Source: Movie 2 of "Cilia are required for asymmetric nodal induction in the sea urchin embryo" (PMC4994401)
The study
The authors ask how left-right asymmetry is first set up in sea urchin embryos, and whether cilia take part, by studying the archenteron (primitive gut) during gastrulation.

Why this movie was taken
It is part of the basic description of live embryos. A mid to late gastrula embryo is seen in vegetal view, focused on the central archenteron region; no treatment is mentioned. The species is not stated for this movie, but is probably Paracentrotus lividus. At this stage embryos were held within a nitex mesh and filmed with a 100x oil objective. There is no fluorescent marker. A: bright field. B: temporal difference image of the same movie, each frame subtracted from the next; black means no change between two frames, and other grey values mark change. A' and B': enlargements of the boxed areas in A and B. Acquired at 35 frames per second and described as real time; no clock or scale bar is visible.

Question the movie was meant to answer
Is there any movement in the central archenteron region, and if so, where and of what kind?

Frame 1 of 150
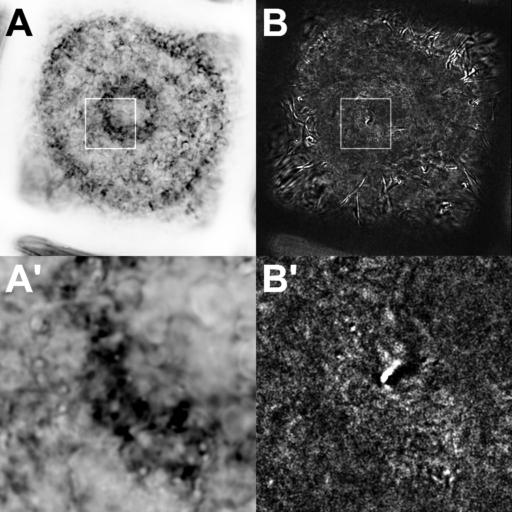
The embryo is a gastrula seen from its vegetal pole. An outer ectodermal epithelium surrounds the blastocoel, and the archenteron, the primitive gut formed by inward folding of the vegetal plate, appears end-on as a dense ring of cells around a paler lumen. From the blastula stage, sea urchin epithelial cells typically carry one apical cilium each, driven by dynein sliding of axonemal microtubules. Ectodermal cilia face the seawater and make the embryo swim; because the gut forms by invagination, the apical surfaces of its cells face the lumen. In several vertebrates, motile cilia in a small organizer create directional fluid flow that helps set left-right asymmetry, so the question here is whether anything comparable moves in the archenteron.

The mesh holds the embryo while its ectodermal cilia are active, leaving paired streaks of change around the outer surface within roughly 29 ms. The blastocoel and most of the gut wall change little beyond faint grain. Two places are exceptions. At the inner edge of the archenteron wall there is a short rod with an adjacent dark counterpart, as expected from a slender structure that shifted position; a thinner streak pair lies near the opposite side of the ring. Both are probably motile cilia, though one difference image cannot exclude drifting particles or show whether they beat, rotate or drive flow.

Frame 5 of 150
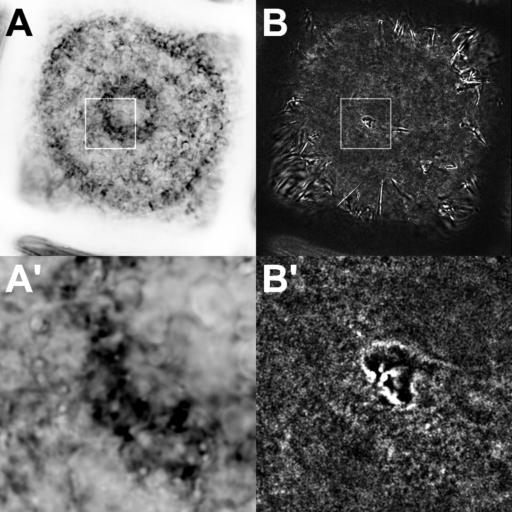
The structure at the inner edge of the archenteron wall is behaving like a beating motile cilium: over roughly 115 ms its difference signal stays in one small area but goes from a short rod to a sharp bend, then a thin line, then curved, loop-like arcs. A drifting particle should move away and keep its shape, so that explanation is now weaker. Probably, dynein-driven sliding of microtubules, restrained within the axoneme, is bending the shaft around a fixed base. Each outline combines two successive positions, so the loops do not prove rotation, and sea urchin cilia can beat fast enough that 35 frames per second may misrepresent stroke direction.

The wall cells themselves hold still, so tissue movement is not the cause. The streak pair near the opposite side of the archenteron keeps flickering and is strong in the last two exposures, so it is possibly a second cilium, though its depth and origin are unclear. Ectodermal cilia keep beating. No flow is demonstrated.

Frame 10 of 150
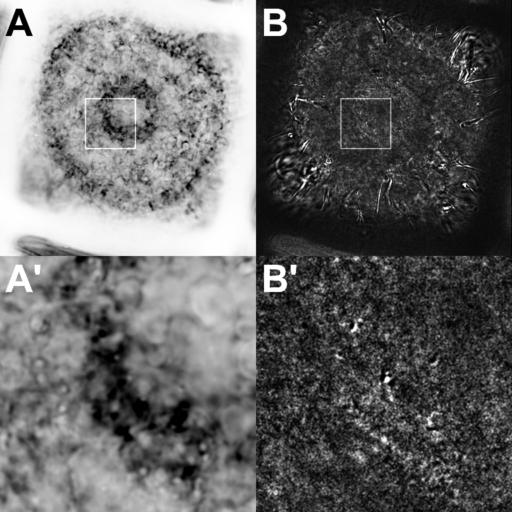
The archenteron cilium appears to go quiet: its signal flares once more as a long bent shaft within about 60 ms of the last note, weakens sharply in the next frame, and is almost lost in the grain one frame later. By now only a small bright-dark pair remains near the same spot, among other specks. Fading in place, rather than sliding away, again fits an anchored cilium better than a drifting particle.

The cilium may have paused, with dynein-driven bending stopping briefly, or it may have swung out of the thin focal plane. A beat that returns it to the same position at every exposure would also cancel its signal, so silence does not prove arrest. Calcium can arrest cilia in sea urchin larvae, but the ectodermal cilia here keep moving, arguing against an embryo-wide stop. The possible second cilium has also faded. The gut wall still holds its shape, and no flow is visible.

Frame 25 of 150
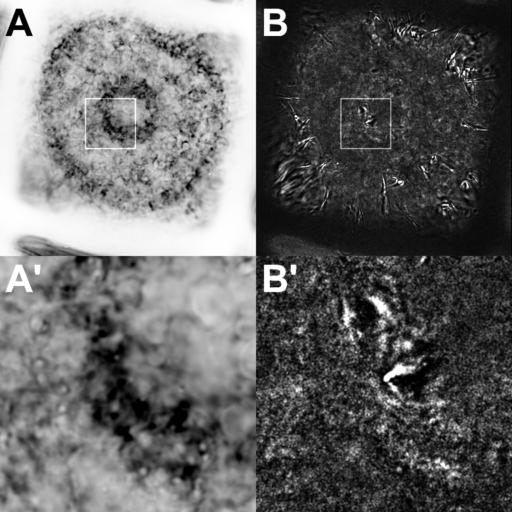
The archenteron cilium resumes moving after a quiet spell, pointing to intermittent beating. For about 0.4 s its site gives little beyond grain and brief flickers at the anchor; a short rod then returns there, and within about 90 ms the signal becomes strong. The main signal narrows to a point on the wall, where a speck had remained earlier, and fans toward the lumen, as expected of a shaft swinging about a basal body anchored in an apical surface.

During this rest the candidate cilium near the opposite wall moves strongly, giving sharp streak pairs in at least four exposures in a row. One gut cilium can therefore be quiet while another is active, so the silence is not a halt of the whole archenteron.

As the first cilium restarts, a second curved signal appears beside it along the same wall. This could be a neighbouring cell's cilium, or another part of one long shaft crossing the focal plane.

A true pause is now more plausible than a beat repeatedly matching the camera, though tilting out of focus remains possible. Ectodermal cilia beat throughout, so any on-off control is probably local. The gut wall stays still, and flow remains undemonstrated.

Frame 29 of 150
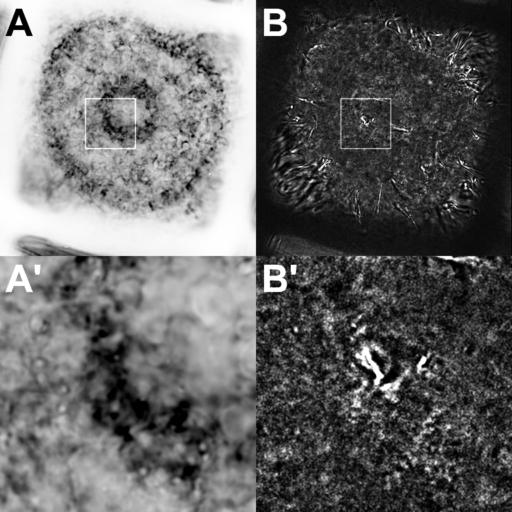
The archenteron cilium keeps beating, so its restart was not a single twitch. Over about 115 ms its signal changes shape at every exposure, yet one end stays at nearly the same point on the inner gut wall. From there the shaft first fans into the lumen, then forms a tight hook, then leans the other way along the wall. That wide swing around one point strengthens the case for an anchored axoneme bent by dynein. It could be a rotary beat or a bending stroke seen obliquely; at this sampling rate, the order of positions cannot give a direction.

The neighbouring curved signal fades within about 60 ms while the main one persists, leaving open whether it was another cilium or a distal part of the same shaft. Other curved and thin signals now appear farther around the lumen, including near the opposite wall, so more than one archenteron cell probably bears a motile cilium. The wall tissue stays still, and ectodermal beating continues.

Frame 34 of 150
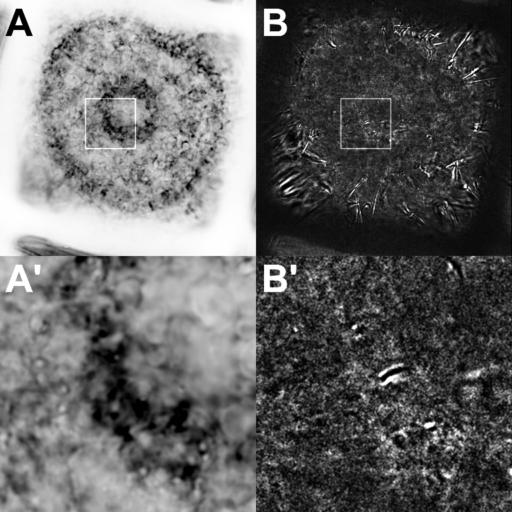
The archenteron cilium continues to beat for another 140 ms or so, but its visible stroke shrinks. One end remains at the same point on the inner gut wall while the shaft first swings into the lumen, then gives a hooked outline, a V opening from the anchor, a thin line with blurred signal beyond it, and finally a short, gently curved pair of bands. The blurred outer part suggests that the tip moves in and out of focus, so the stroke is probably three-dimensional. The smaller final signal could mean slowing, but a tilted shaft or two similar beat phases would look the same.

Farther along the wall, broad diffuse arcs fade while a speck keeps reappearing at a separate fixed point. This modestly favours a neighbouring cilium over a distal part of the first, though a jostled granule is possible. A curved streak recurring elsewhere in the lumen adds another candidate. Neither a consistent beat direction nor flow can be established.

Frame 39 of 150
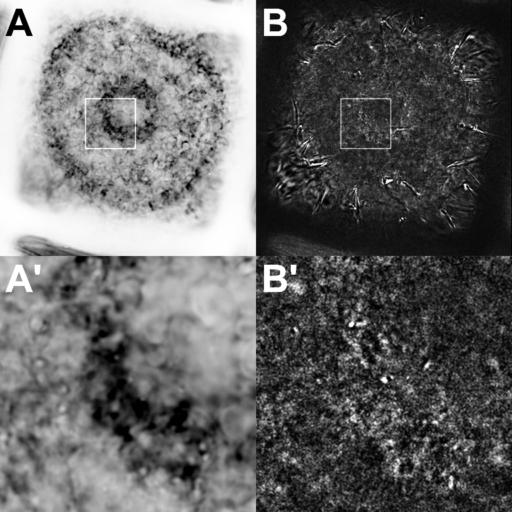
The archenteron cilium swings widely again, then loses almost all its signal within one exposure, about 29 ms. The small stroke in my last note was therefore not a steady run-down. It shrinks a little further to a faint hook, then expands into a bright fork with an arc reaching over the lumen, a thick bent pair leaning along the wall, and finally a V with one long blurred arm. All these shapes converge on the same point of the inner gut wall, where only a speck remains now, so the basal body has probably stayed put while dynein bent the shaft.

The abrupt silence could be the start of another pause, but a single matching pair of beat positions would look the same; the next frames should distinguish them. Meanwhile a thin streak recurs across the lumen, near the opposite wall, suggesting a second cilium moving independently. Ectodermal cilia still beat, and the gut wall stays still.

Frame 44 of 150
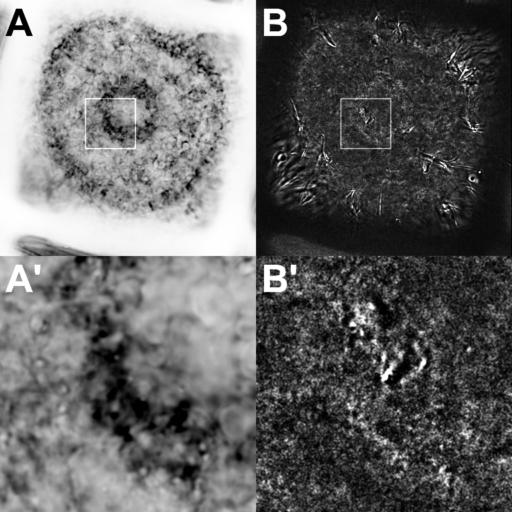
The archenteron cilium was probably pausing: after falling silent it stays nearly still for about four more exposures, roughly 115 ms, then moves strongly again within one. This favours a pause over the single matched pair of beat positions I left open, since a beat locked to the camera would have to match repeatedly and then lose step abruptly. A shaft tilted out of focus would still look similar.

During the quiet spell only small specks flicker, one at the anchor and one toward the lumen, perhaps slight motion of an otherwise resting shaft. The renewed signal spans these two points as curved bright-dark bands, consistent with bending resuming from the same basal body. A blurred patch flares beside it at the neighbouring wall speck, again nearly together, so coupled cilia or one long shaft both remain possible.

The candidate cilium near the opposite wall flickers during the pause, and ectodermal cilia keep beating, so control appears local. The gut wall stays still.

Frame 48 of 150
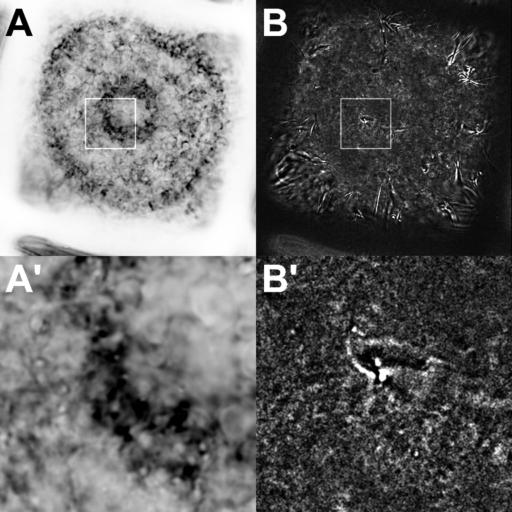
The archenteron cilium, once restarted, keeps beating with a wide stroke through all four exposures, about 115 ms, and repeats a sequence of poses seen in the previous bout. From the same point on the inner gut wall, its signal goes from a straight shaft pair to a V open toward the lumen, then a flattened bend across the lumen, and now a broad hook with one arm along the wall and another across the lumen. V, flattened pair and broad hook came in the same order before the last pause, so the cilium probably has a stereotyped stroke produced by ordered dynein activity rather than random bending. The real direction remains uncertain, because a faster beat sampled at 35 frames per second could give the same order.

Midway, a separate streak pair appears at the neighbouring wall site while the V is still present. Since the V can already account for two positions of the first shaft, this favours a second cilium. Yet the current hook nearly reaches that site, so some earlier flashes there may have been the first cilium's tip. The gut wall stays still, and flow remains undemonstrated.

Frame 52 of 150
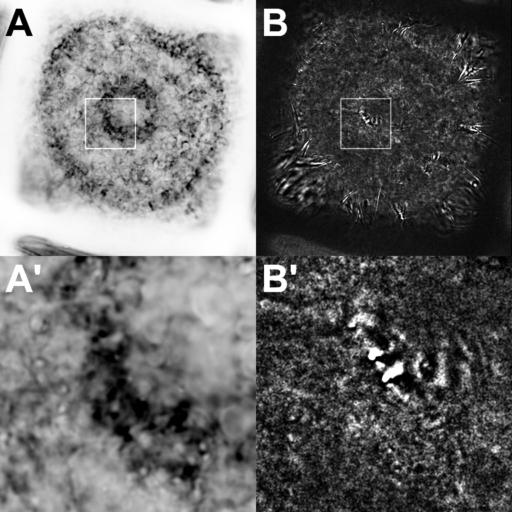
The archenteron cilium stays active for another four exposures, about 115 ms, making this bout at least 230 ms long, but its stroke now seems to leave the focal plane more. The broad hook collapses to a short, thick pair at the anchor. The shaft then stands along the inner gut wall with a faint extension, and next gives a tight arc set slightly away from the anchor, where only a speck marks the base. It now produces coarse patches along the wall, with blurred parallel bands reaching into the lumen.

Those bands are probably fringes from a defocused shaft, so they need not mean several cilia. They support a three-dimensional beat, though a rotary path and a tilted bending stroke remain indistinguishable. The signal no longer narrows to one clean point, so a neighbouring cilium could contribute.

The candidate near the opposite wall fades while this cilium moves, consistent with separate timing. The gut wall stays still and ectodermal cilia keep beating; the luminal bands are not evidence of flow.

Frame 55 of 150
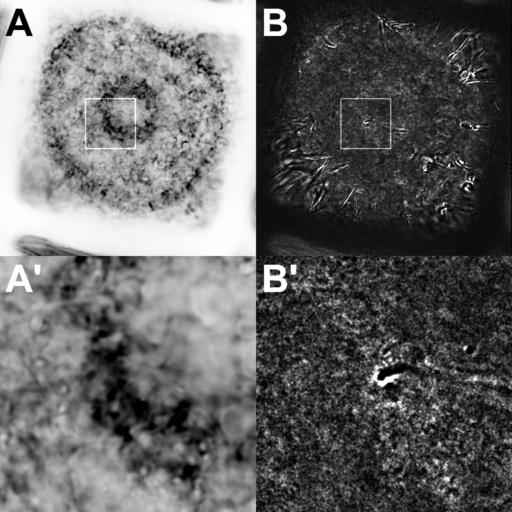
The archenteron cilium seems to move mostly out of focus and then back within three exposures, about 86 ms, rather than entering a lasting pause. Its coarse patches along the inner gut wall first break into a small hook at the anchor with a streak into the lumen. The signal then almost vanishes at the base while a blurred, forked patch persists farther into the lumen, which suggests that the outer shaft was still moving. One exposure later a compact, sharp bright-dark pair returns at the old anchor, as expected if the basal body stayed put while dynein bent the shaft in three dimensions. A very brief pause cannot be excluded.

The candidate cilium near the opposite wall becomes active again as the first one dims, and still gives a sharp streak pair when the first returns. The two overlap without keeping step, favouring independent beating over strict alternation. Faint bands in the lumen lead to that second streak, so they probably belong to it and are not evidence of flow. The gut wall remains still.

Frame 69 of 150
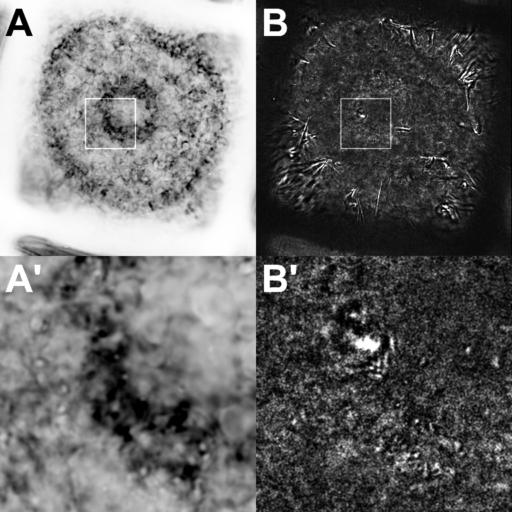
The archenteron cilium keeps moving over about 0.4 s, in an uneven bout rather than at a steady stroke. From the old anchor on the inner gut wall, it first opens into a V with blurred fringes in the lumen. It then weakens to a small hook and a short streak, and extends again as a long, forked shaft. The weak phase never goes fully silent, so a smaller or out-of-plane stroke fits better than a full pause.

While the long shaft is out, a separate pair of arcs appears at the neighbouring wall site, which further favours a second, adjacent cilium. The strongest signal then becomes a broad bright-dark patch and shifts along the wall toward that site, leaving only faint fringes near the anchor. This is probably a defocused or nearly end-on shaft, perhaps the neighbour's; a loose particle pushed by the cilia is also possible.

The candidate near the opposite wall goes quiet, then returns, again on its own timing. The gut wall stays still, and the shifting patch alone does not show flow.

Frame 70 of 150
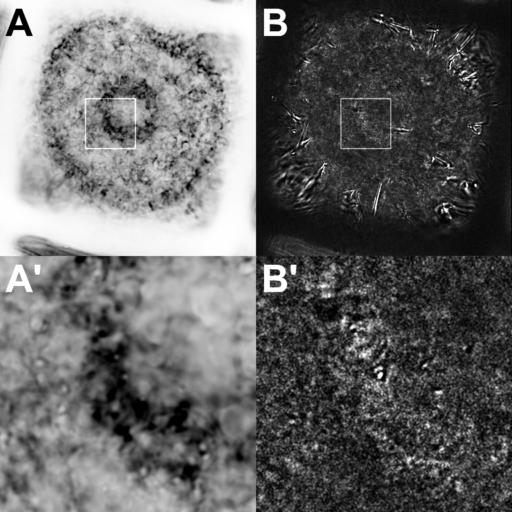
The archenteron cilium's motion drops abruptly within one exposure, about 29 ms. The broad patch along the gut wall is gone, leaving faint mottling and a compact bright-dark pair with weak fringes close to the old anchor. This fits a basal body that stays put while the shaft pauses or moves out of focus; one quiet exposure cannot separate these, and a structure holding its new position would also stop giving a signal.

The vanished patch was therefore not a lasting shift of activity to the neighbouring site. A weaker, blurred bright-dark patch now lies still farther along the wall from the anchor. It could be a defocused shaft, perhaps the neighbour's, but a loose particle carried away and out of focus remains possible.

The candidate cilium near the opposite wall still gives a sharp streak as this one dims, again suggesting independent timing. Ectodermal cilia keep beating, the gut wall stays still, and flow remains undemonstrated.

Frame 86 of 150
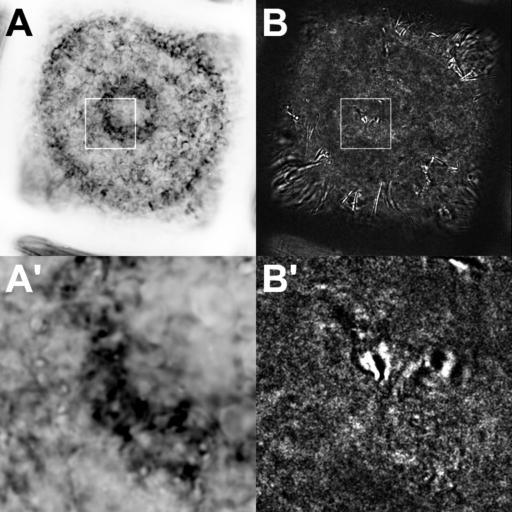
The archenteron cilium completes another rest-and-restart cycle, so intermittent beating now looks like a recurring behaviour. For about 230 ms after the abrupt drop, its strong signal is absent. Near the anchor, only faint, slender parallel lines appear along the gut wall, probably from slight motion of a nearly resting shaft still in focus. That favours a true pause over complete tilting out of the focal plane.

The shaft then becomes strong within one exposure, first leaning along the wall. Over the next 200 ms it gives a V into the lumen, a smaller hook, a broad fork with an arc over the lumen, and now a narrow V leaning along the wall at the old anchor. V, fork and lean follow the order of earlier bouts, as expected of one repeating stroke. A second compact pair lies farther into the lumen, joined to the V by weak fringes; it may be the outer part of the same shaft recrossing focus, though another cilium is possible.

The candidate near the opposite wall is active during part of the pause and again at restart. A third site, at the edge of the lumen about a quarter turn from the anchor, also becomes active again, two exposures before the main cilium restarts. The wandering patch has not returned. Ectodermal cilia keep beating and the gut wall stays still; flow remains undemonstrated.

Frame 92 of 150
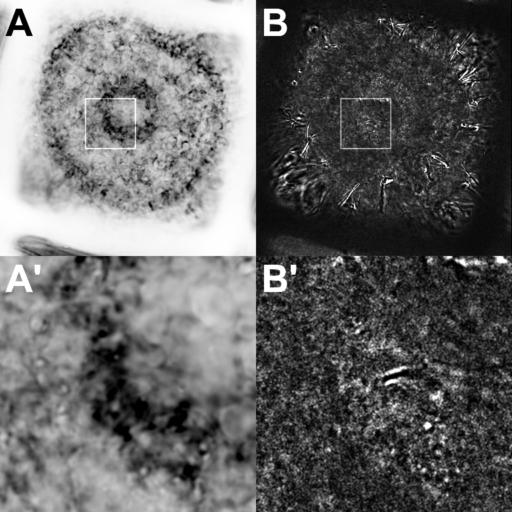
The archenteron cilium stays active throughout these six exposures, about 170 ms, but its stroke waxes and wanes within the bout. Its signal first bends along the gut wall with blurred fringes and shrinks to a small hook. It then bursts into coarse patches on both sides of the anchor, becomes a V opening into the lumen, and ends as a short, gently curved pair. The sharp shapes still converge on the same point, while the shaft now points into the lumen. This fits dynein bending an anchored axoneme in three dimensions, with much of the stroke out of focus.

The outer signal in the lumen fades with the hook and returns with the wide stroke, which favours the distal part of the same shaft over a second cilium.

The candidate near the opposite wall gives no clear streak in this interval. The strong streaks now, as this cilium weakens, belong to the third site at the edge of the lumen, about a quarter turn from the anchor. One gut site can thus be silent while two others move. The present small stroke is not a pause. The gut wall stays still, and no flow is demonstrated.

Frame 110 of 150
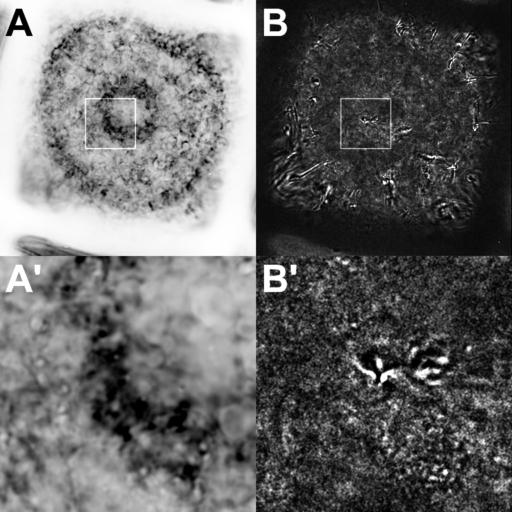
The archenteron cilium goes through another rest and restart within about half a second, and it stops and starts at familiar points of its stroke. The small stroke in my last note widens again within about 90 ms, throwing coarse arcs into the lumen, and one exposure later the shaft leans far along the gut wall. It then drops to faint curved bands in a single exposure, as it did after the same long lean before two earlier rests. For about 230 ms only these bands and a compact speck remain at the old anchor. The shaft next reappears as short curved bands, much as after the first two rests, opens into a strong V, and now forms a fork at the anchor linked to bent streaks deeper in the lumen, probably the outer part of the same shaft. Halting and restarting in recurring poses favours a true pause, perhaps with dynein switching held at one stage of the cycle.

A speck also persists farther along the wall during the pause, and blurred patches flare near it at restart. This modestly favours a neighbouring cilium resuming almost together, though a long defocused shaft remains possible.

The candidate near the opposite wall keeps moving for three exposures after this cilium falls quiet, stops, then returns with the restart; the third luminal site moves early in the rest. Timing is therefore neither shared nor strictly alternating. The gut wall stays still, ectodermal cilia keep beating, and flow remains undemonstrated.

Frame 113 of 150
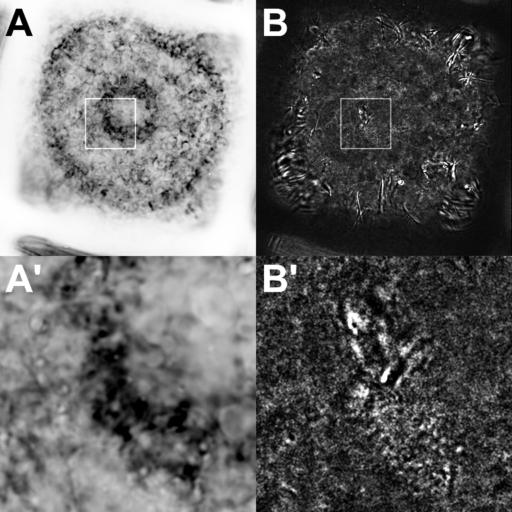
The archenteron cilium carries its new bout through another three exposures, about 86 ms, while its stroke reorients from across the lumen to along the gut wall. The fork at the anchor first tightens into a thick hook, with rounded, fringed arcs still moving deeper in the lumen. One exposure later those arcs are gone, and a strong curved shaft leans along the wall, with a shorter arm into the lumen. Now a thin, straight pair remains near the anchor, with long blurred patches farther along the wall. Fork, thick hook and long lean came in this order in several earlier bouts, so this is probably one stage of a stereotyped stroke that sweeps the shaft from the lumen toward the wall, unless a faster beat is being undersampled.

Losing the luminal arcs just as the shaft swings away favours their being its outer part rather than another cilium. The blurred patches may likewise be that outer part out of focus, although a neighbouring cilium could contribute. Dynein is probably bending the axoneme in three dimensions, but rotation is not established.

The candidate near the opposite wall fades meanwhile, so this cilium can beat without it. The gut wall stays still, and flow remains undemonstrated.

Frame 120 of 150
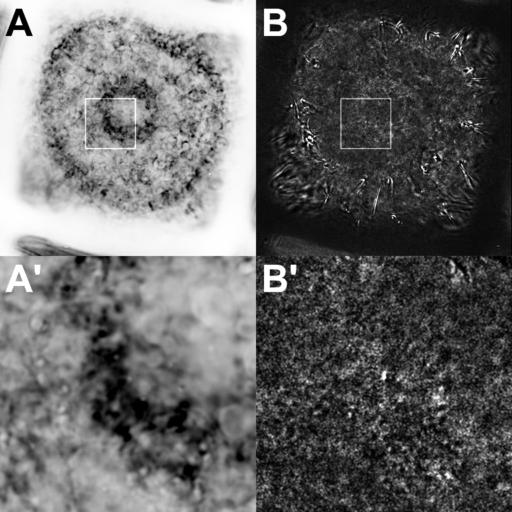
The archenteron cilium winds down over about 200 ms and may be entering another rest. Its signal first weakens to streaks along the wall, then rebounds within one exposure as a thick hook. The bend of that hook lies farther along the wall than the old anchor, on the side away from the neighbouring site, so either the stroke has changed plane or a second shaft beside the first is contributing. The signal shrinks through a V and a faint outline to a small fork and then a compact pair back near the anchor with a short streak into the lumen, and now only a speck remains there, as after earlier bouts. Dynein-driven bending probably lost amplitude before stopping, unlike the abrupt silences seen before. However, a shaft tilting out of focus would look similar, and a single quiet exposure cannot confirm a pause.

The blurred patches along the wall fade before the signal at the anchor does, which fits the outer shaft leaving focus or ceasing its wide swing, without excluding a neighbour. At the third luminal site, a bent streak appears as this cilium falls silent, so other cilia are probably not stopping at the same moment. Ectodermal cilia keep beating, the gut wall stays still, and flow remains undemonstrated.

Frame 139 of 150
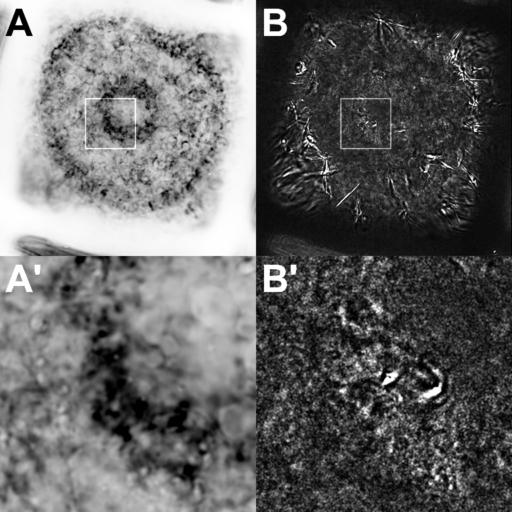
The archenteron cilium rests only briefly, then moves in an unsteady and altered way. Its site stays almost silent for about another 90 ms, a short rod and then a speck flicker near the anchor for two exposures, and after one more quiet exposure a strong looped outline appears, about 200 ms after my last note. Over the next 0.3 s bursts alternate with lulls: the loop contracts to a clump, fades to faint parallel bands toward the lumen, returns as a thick bent shaft with coarse patches, and drops to a compact pair. It now includes a strongly curved arc deeper in the lumen.

The strongest parts of several bursts lie farther along the wall than the old anchor, while smaller signals still recur at the anchor itself. The cycle of poses repeated in earlier bouts is no longer recognisable. Dynein may be bending the same shaft in a different plane, or a second shaft rooted close by may have become active; the frames do not decide. A ring-like patch farther along the wall in the other direction may be a neighbouring cilium.

The third luminal site moves during the first 60 ms of the rest and then goes quiet, and the opposite-wall candidate gives sharp streaks only after the restart, so a partly shared lull is possible. Ectodermal cilia never stop, so pausing is still local to the gut; flow remains undemonstrated.

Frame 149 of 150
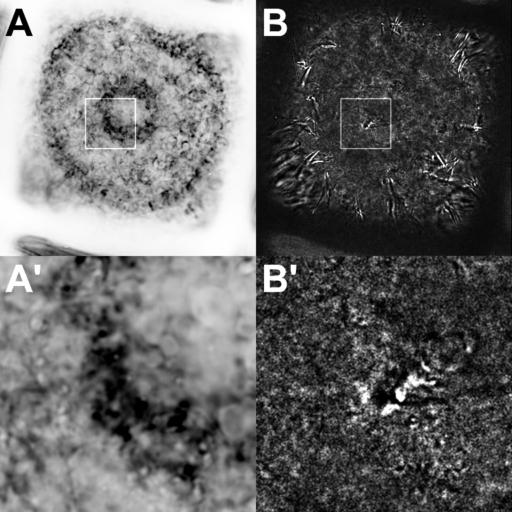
The archenteron cilium moves for most of another 290 ms, with two dips. Its luminal arc shrinks to a short curve and the anchor signal weakens, then diffuse curved bands suggest that much of the shaft is out of focus. It returns as a sharp hook, narrows to a short streak, gives a slender, nearly closed outline, almost vanishes for one exposure, and is now a thick bent shaft reaching into the lumen. The closed outline may just be two successive positions, so rotation remains unproven.

The bend of the hook lies beyond the old anchor, while a separate small signal sits at the anchor itself. Dynein could be bending one shaft so that its curve sags along the wall, or two closely rooted cilia could be moving together; a single fixed pivot no longer explains the shapes as well as it did in earlier bouts.

The patch farther along the wall on the other side recurs with small specks while the hook is separately visible, which modestly favours a neighbouring cilium. The third luminal site also gives brief streaks.

Across the movie, the archenteron's movement is local, intermittent and cilium-like; its wall stays still while ectodermal cilia beat throughout. Directional flow remains undemonstrated.

